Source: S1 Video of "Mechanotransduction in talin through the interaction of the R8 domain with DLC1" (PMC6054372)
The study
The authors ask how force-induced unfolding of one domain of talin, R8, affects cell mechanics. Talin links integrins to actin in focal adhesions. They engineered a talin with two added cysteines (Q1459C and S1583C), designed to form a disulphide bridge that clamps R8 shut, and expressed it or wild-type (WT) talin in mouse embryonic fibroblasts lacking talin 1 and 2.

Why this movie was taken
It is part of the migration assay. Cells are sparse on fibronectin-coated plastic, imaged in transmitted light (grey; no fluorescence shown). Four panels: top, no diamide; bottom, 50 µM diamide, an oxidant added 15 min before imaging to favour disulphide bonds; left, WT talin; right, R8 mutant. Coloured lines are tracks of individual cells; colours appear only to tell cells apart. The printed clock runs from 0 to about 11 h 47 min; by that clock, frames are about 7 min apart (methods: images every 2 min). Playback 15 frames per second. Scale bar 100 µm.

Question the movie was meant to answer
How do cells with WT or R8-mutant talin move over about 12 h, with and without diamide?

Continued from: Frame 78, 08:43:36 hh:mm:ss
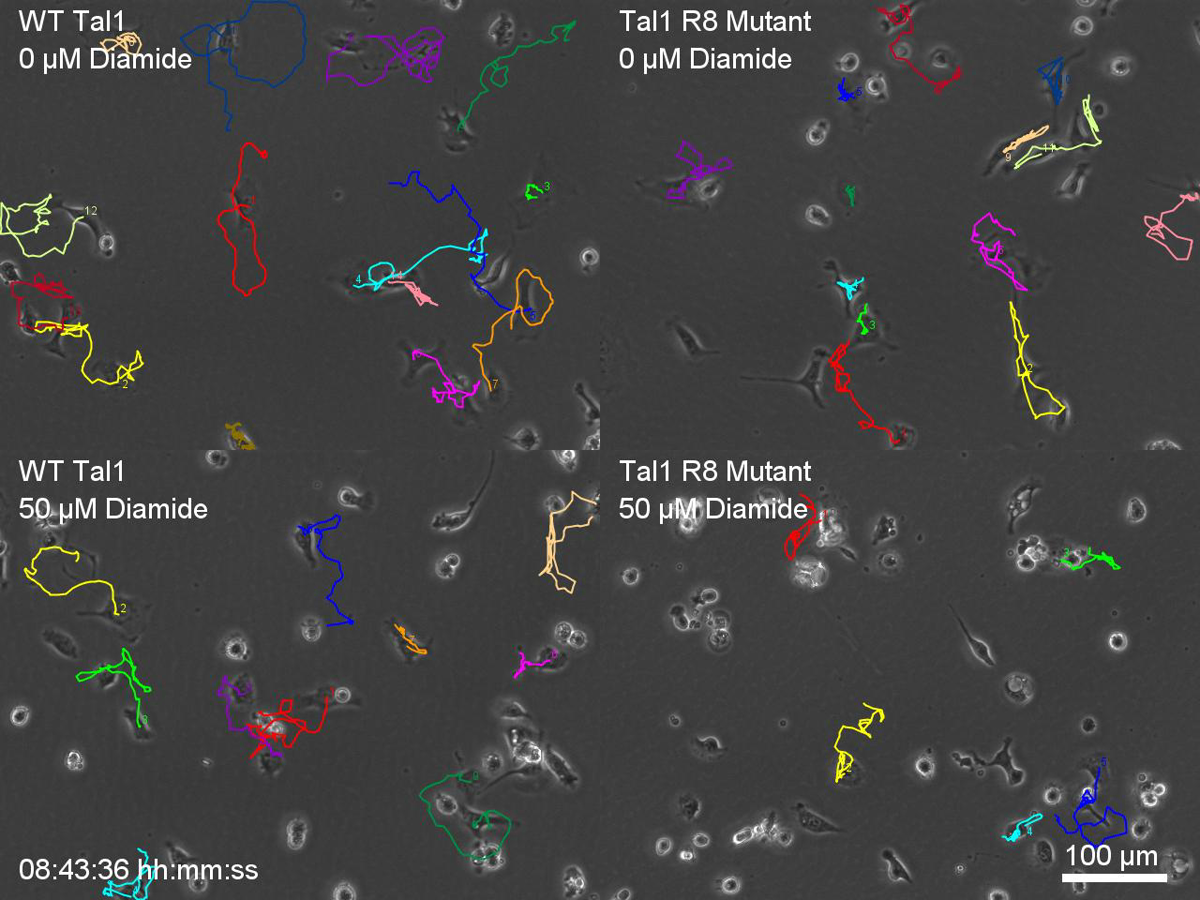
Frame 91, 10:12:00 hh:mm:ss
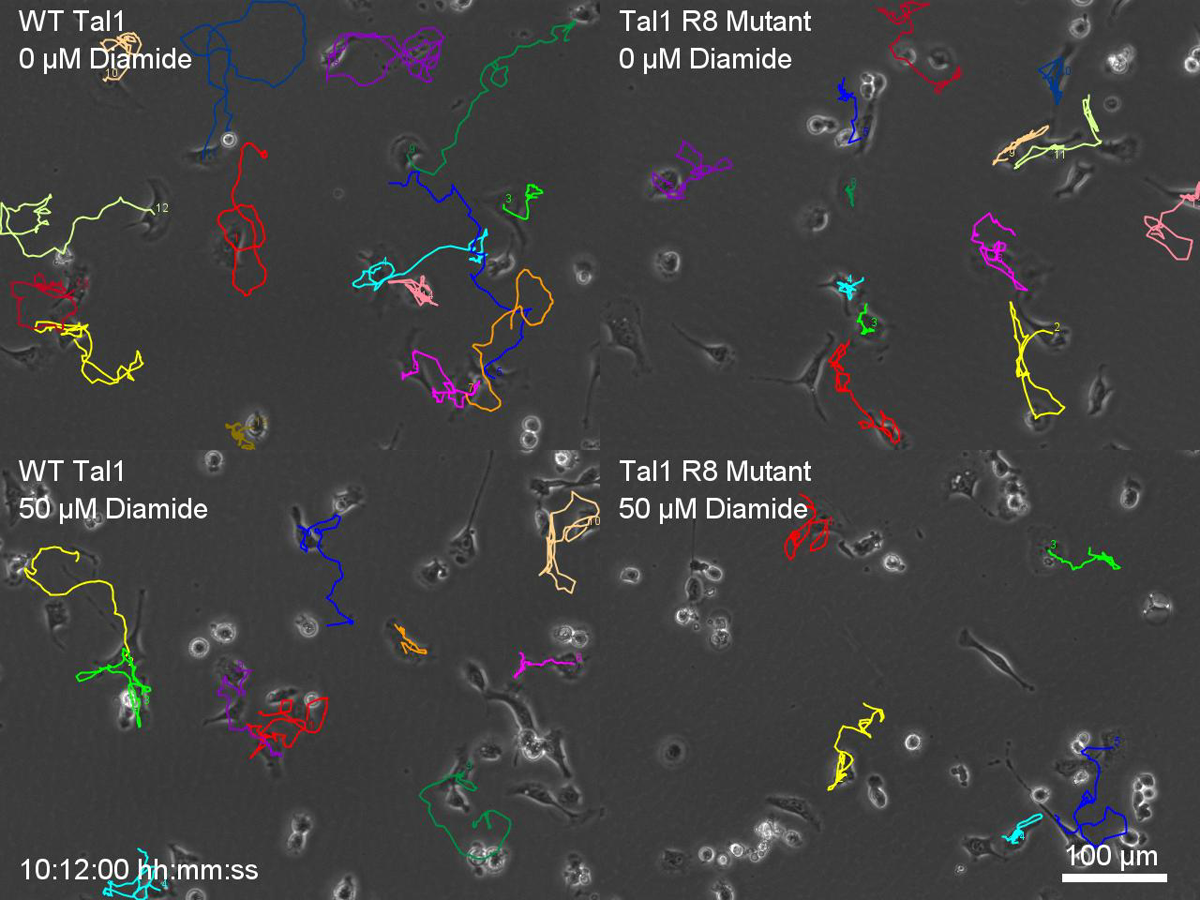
Some diamide-treated mutant fibroblasts can settle the contest between protrusions, so the earlier idea that they lack a dominant front is too general. After 08:57 the three-armed cell loses that shape. By 09:10 its body appears to have shifted along one arm, and by 09:31 it trails a long, thin tail that persists to 10:12. One front probably won while rear adhesions released slowly, though neighbours crowd the body's new position. The spindle-shaped mutant still alternates between one and two broad ends and gains only about 25 µm.

Round clumps leave both crowded mutant sites; one pulls away by 09:44 and exposes a flat tracked cell that stays put. Firm and weak attachment therefore coexist under the same treatment.

Without diamide, one mutant that had long stayed in place advances about 45 µm, mostly by 09:31, and another travels 50 µm. Several WT cells cover 60–75 µm and one more than 100 µm. Another WT cell, round by about 09:38, constricts at 10:05 and is two touching bodies by 10:12, so it has divided. Treated tracks are shorter in both genotypes: mutants move at most about 25 µm and WT cells at most about 35 µm, ranges that overlap too much to isolate R8's contribution.

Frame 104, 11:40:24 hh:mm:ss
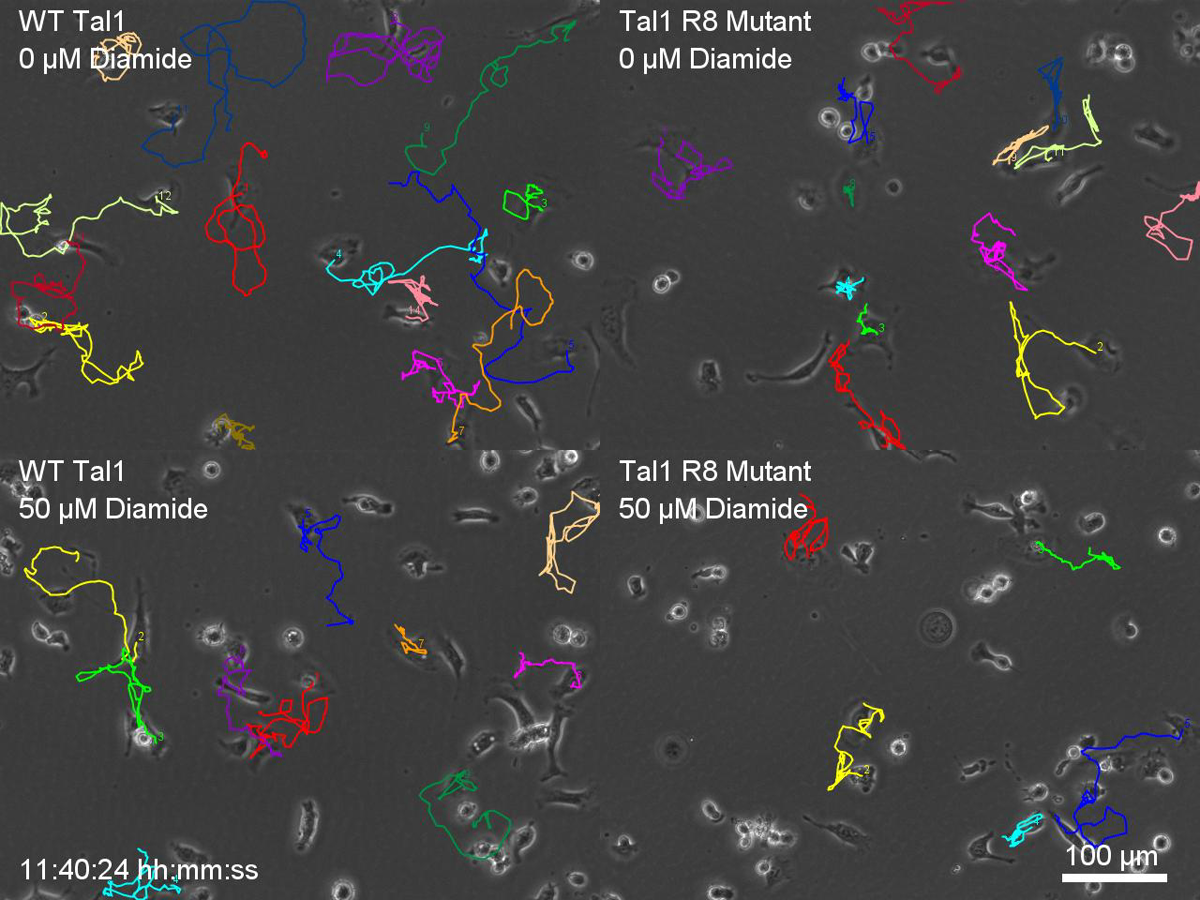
Under diamide, clamp-competent mutant fibroblasts can still crawl a long way. One tracked mutant, a daughter of the treated cell that divided at about 07:35, advances about 70 µm, roughly 30 µm by 10:52 and most of the rest by 11:13, suggesting a productive front coupled to rapid rear release. Most tracked diamide-treated WT cells move only short distances here, so treated mutants are not uniformly the less mobile group.

The capacity is uneven. An untracked mutant spindle contracts by 10:52, re-extends with a broad front by 11:13, becomes compact by 11:26, then extends again with little net travel; its traction probably fails to hold new protrusions. Round cells also appear between frames in open areas, again pointing to weak attachment.

Without diamide, one WT cell travels about 80 µm, mostly by 10:39, while another sweeps a curved path near 100 µm. An untreated mutant is round by 10:25, cleaves at about 10:52, and its daughters flatten and move apart from about 11:13. The WT daughters born at about 10:05 separate too, joined for a while by a thin strand. Individual behaviour varies too much for these tracks alone to establish R8's effect.

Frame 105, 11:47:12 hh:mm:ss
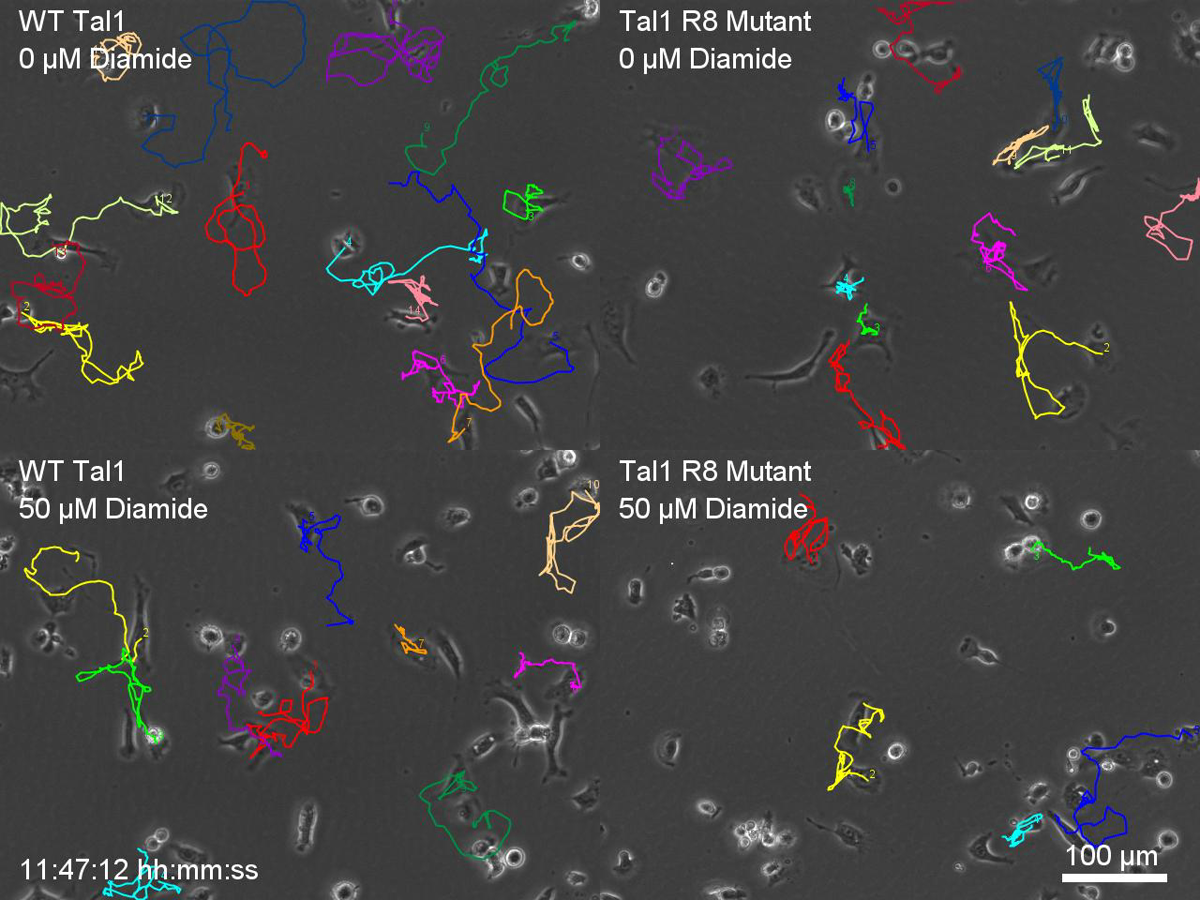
Under diamide, adhesion stays unstable to the end, and in cells of both genotypes. Within these seven minutes a small mutant spindle shortens, and an elongated WT cell rounds up. A stretched mutant beside the end of one track is no longer seen in that form; it may have pulled in its body, but its neighbours have shifted too much to follow it. Retraction this fast suggests myosin tension overcoming weak adhesions, although neither tension nor adhesions are visible. A bright mutant doublet vanishes and a similar pair sits roughly 45 µm away over a tracked cell, more consistent with drift than crawling. Yet the far-travelling mutant gains about another 12 µm.

Untreated cells of both genotypes mostly continue small movements and shape changes, with tracks barely longer. Over the whole movie, cells in all four groups can migrate, divide and re-spread, and diamide leaves more cells of each genotype poorly spread. Any added cost of clamping R8 needs comparison across many tracked, attached cells, with the WT diamide group as control.

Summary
Fibroblasts crawl when actin pushes a front forward, integrin adhesions anchor it through talin, and the rear lets go. In this movie the re-expressed talin is the cells' only talin. Untreated cells of both genotypes spread, polarized and moved in bursts, with pauses, reversals and loops. Five of fifteen tracked WT cells ended more than 100 µm from where they started, the farthest about 215 µm, and one covered roughly 95 µm in the hour after 04:52.

Cells also divided in all four groups. They rounded, usually for half an hour or so, cleaved, and their daughters flattened and separated: untreated mutants at about 02:43, 03:20, 07:56 and 10:52; untreated WT cells at about 05:40, 07:42, 07:49 and 10:05; treated WT cells at 06:00 and 06:27; and a treated mutant at about 07:35. Some rounding was therefore mitotic rather than failed adhesion.

With diamide, many cells of both genotypes were round from the start and shifted abruptly, as loosely attached cells would. Some spread cells rounded up in the first hours. From about 05:20 more cells flattened and polarized, although others kept rounding to the end. Mutants under diamide could make fronts, often without gaining ground, yet one daughter cell advanced about 70 µm between 10:12 and 11:40. Polarity probably became travel only when one front won and the rear released. Talin folding, adhesions and tension were not visible.

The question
Partly answered. WT and R8-mutant cells both migrate for hours without diamide, and attached cells of both still crawl with it (tracks at 11:47). Untreated WT tracks look the most extensive; untreated mutant tracks are mostly more compact, with exceptions. Diamide leaves more cells of both genotypes round (00:00, 02:56), so part of its effect does not need the R8 cysteines. Four of the five treated mutants end about 30–70 µm from their starts, within the treated WT range of about 30–110 µm; the fifth ends roughly 150 µm away, farther than any of the ten treated WT cells. The movie cannot show that clamping R8 slows migration. Tracks also run through divisions, following one daughter.

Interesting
First, untreated mutant tracks look more compact than untreated WT tracks at 11:47. The cysteines might alter R8 or bridge without added oxidant, but expression level or crowding could also explain it. Confidence is low to moderate. Compare speeds across replicates at matched talin levels, add a reducing agent, and test single-cysteine mutants.

Second, some diamide-treated cells spread late, from about 05:20. Cells may be reducing the oxidant, or simply attaching slowly; some late flat pairs are daughters of divisions. Glutathione in HEK cells recovered within an hour of a higher dose (PMC2603474), so a lag of hours would need slower protein repair or slow attachment. Late spreading is fairly sure; its cause is not. Re-dose diamide at 6 h, follow a glutathione redox sensor, and treat cells that are already fully spread.

Third, treated cells complete division and spread again, a test of adhesion rebuilding within single cells. One treated WT cell stayed round for over an hour before cleaving, longer than the others. Timing mitosis and daughter spreading across many cells, with labelled DNA, would show whether diamide or the R8 clamp slows either. Separately, two large round treated WT bodies at 07:15 show an internal partition; stalled cytokinesis, swollen dying cells or cells stuck together could explain them, with low confidence.

